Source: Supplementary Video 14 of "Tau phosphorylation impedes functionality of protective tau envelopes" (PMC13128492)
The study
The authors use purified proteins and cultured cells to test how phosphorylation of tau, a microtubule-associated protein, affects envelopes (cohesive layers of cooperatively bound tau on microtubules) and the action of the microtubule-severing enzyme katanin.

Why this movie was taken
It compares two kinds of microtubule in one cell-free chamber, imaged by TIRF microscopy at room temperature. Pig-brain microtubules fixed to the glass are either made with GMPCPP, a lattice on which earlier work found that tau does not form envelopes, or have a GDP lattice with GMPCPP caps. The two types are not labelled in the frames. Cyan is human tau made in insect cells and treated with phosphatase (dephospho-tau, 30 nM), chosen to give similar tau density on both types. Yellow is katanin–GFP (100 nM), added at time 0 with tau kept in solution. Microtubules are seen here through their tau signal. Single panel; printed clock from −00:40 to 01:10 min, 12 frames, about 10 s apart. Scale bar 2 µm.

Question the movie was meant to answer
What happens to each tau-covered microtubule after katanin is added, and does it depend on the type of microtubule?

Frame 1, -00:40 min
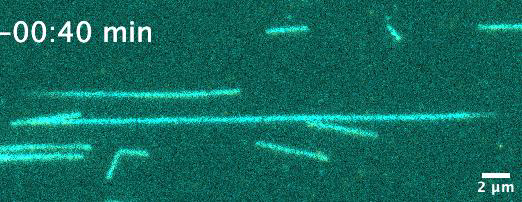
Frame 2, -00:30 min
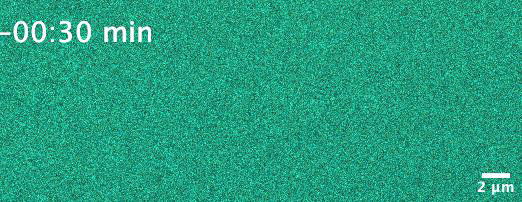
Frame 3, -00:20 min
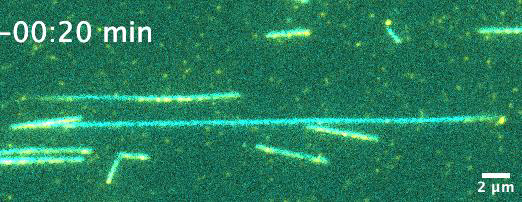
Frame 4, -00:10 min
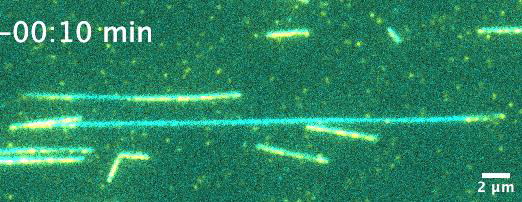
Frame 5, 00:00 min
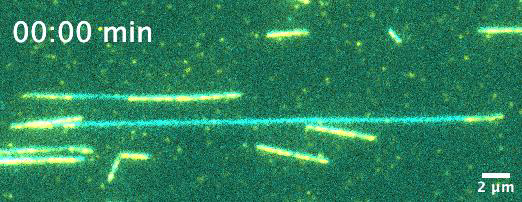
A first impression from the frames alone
One continuous filament has a pre-set boundary between protected and destroyed lattice, despite similar tau on both sides. Seen: before katanin, tau is similar across this border, but the faint katanin-channel signal steps up close to where katanin later stops. Katanin coats and destroys the long flank but spares the middle. Inference: this may be a within-filament experiment in which a long GMPCPP segment, grown or annealed onto GDP lattice, differs from it in envelope formation. Tau amount, chamber position and katanin exposure are matched better here than between separate filaments. If it is all GDP lattice, an envelope edge would instead be stable without a lattice junction, which would also be notable.

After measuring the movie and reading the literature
GMPCPP cap destroyed, GDP middle of filament spared
On one microtubule in this movie the severing enzyme coats and destroys both end pieces and at first spares the middle, as expected for the arrangement that the paper's own figure draws: GMPCPP ends on a GDP core.

The first reader saw one tau-coated filament whose ends katanin destroys while about 4 µm of its middle is at first spared, and guessed at a junction between GMPCPP and GDP lattice. The observation is real and the guess agrees with the paper, but the tidy version rests on a single border.

What could not be tested comes first. No movie or figure I opened labels the lattice in its own channel, measures tau exchange across a junction, or adds katanin to capped GDP microtubules without tau. That a tau envelope, and not the lattice itself, keeps katanin off is therefore the authors' inference here.

At the right-hand border, tau before katanin is 87 on the spared side and 96 on the doomed side, so more tau cannot explain sparing. The katanin channel already steps from 7 to 19 (block-permutation p = 0.0004). Once katanin arrives the contrast becomes 16 versus 133, with little saturation and no sideways drift. The border is roughly, not strictly, fixed: fits range over about 1 µm, and the katanin edge creeps toward the middle between frames 3 and 5. The flank then breaks up; a remnant of the middle lasts to frame 10.

I measured four junctions: both borders of this filament, the right tip of the long microtubule, and one end in Supplementary Video 13. Katanin loads and the outer piece is lost in four of four. Tau is matched in only one of four; elsewhere the outer piece has about half the tau of the body. The signal before katanin is raised in two of four and is absent at this filament's own left end. "Similar tau on both sides" thus holds for the right border alone. The spared taxol filament in each of two other movies shows no katanin-loaded end.

Extended Data Fig. 8a shows this field and draws this filament GMPCPP-GDP-GMPCPP. Methods say caps were grown with 488-labelled tubulin, which would explain the faint early step; given the mixed counts, I treat this as inference and rest the assignment on the schematic. The text says GDP microtubules fall apart once katanin removes their caps, which accounts for the later loss of the middle. Extended Data Fig. 9a shows sharp katanin borders within single taxol microtubules, at envelope edges. An eLife paper restates that tau does not form envelopes on GMPCPP.

What is left is a paired cap-versus-core measurement, which I did not find plotted. It would strengthen a published conclusion, so the score is low.

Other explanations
1. All-GDP filament with a stable envelope edge: about 3%. ED Fig. 9a shows such edges with katanin-coated bare lattice on taxol microtubules, so the behaviour is possible without a junction. Against it here: the schematic and the pre-katanin step at the right border. The uncertain marker at the left cap keeps it open.
2. Less tau, not lattice, lets katanin in: rejected at the right border (flank has 10% more tau in frame 1). NOT rejected at the other 3 junctions, where the outer piece carries about half the tau.
3. Two filaments, annealed or abutting: about 5%; no tau doubling at the border. Annealing would still give a GMPCPP/GDP junction.
4. Katanin already in the chamber at frame 1: about 5%; the flank signal rises four-fold by frame 3 (19 to 77).
5. Tau bleed-through: fails at the right border (red/tau 0.08 vs 0.19), but may contribute to faint red on tau-bright bodies.
6. Drift, saturation, display: under 2%.
7. Lattice changes katanin affinity independently of tau: about 12% as main cause; no test available.

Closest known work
PMC13128492 (source, opened): nearest. Same filament, same lattice assignment, same protection claim; also katanin borders at envelope edges on taxol microtubules (ED Fig. 9a). Left over: only a paired cap/core measurement, which I have for 1 tau-matched junction.
PMC13619133 (passages opened): states that tau does not form envelopes on GMPCPP microtubules but does on GDP or taxol lattices, citing Siahaan 2019, 2022 and Tan 2019, and reports lower envelope frequency on GMPCPP than taxol (0.07 vs 0.18 per µm). Differs: separate filaments; no katanin experiment in the passages returned.
Siahaan 2019 and 2022 were not found in the open search and not opened.
PMC3260198 and PMC10505170 (not opened, abstracts only): segmented lattices; no tau or katanin mentioned in the openings shown.

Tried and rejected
Higher tau on the spared side: rejected at the right border only. Matched tau as a general feature of junctions: rejected, 1 of 4. Pre-katanin signal as a general cap marker: not supported, 2 of 4 in absolute terms. A strictly fixed border: not supported, fits range 122-136 px. Saturation: at most 6% of flank red pixels; my earlier saturation remark read green as red and is withdrawn, as is the remark about uncorrected x drift. Loss of the uncapped core as a new finding: already in the text.

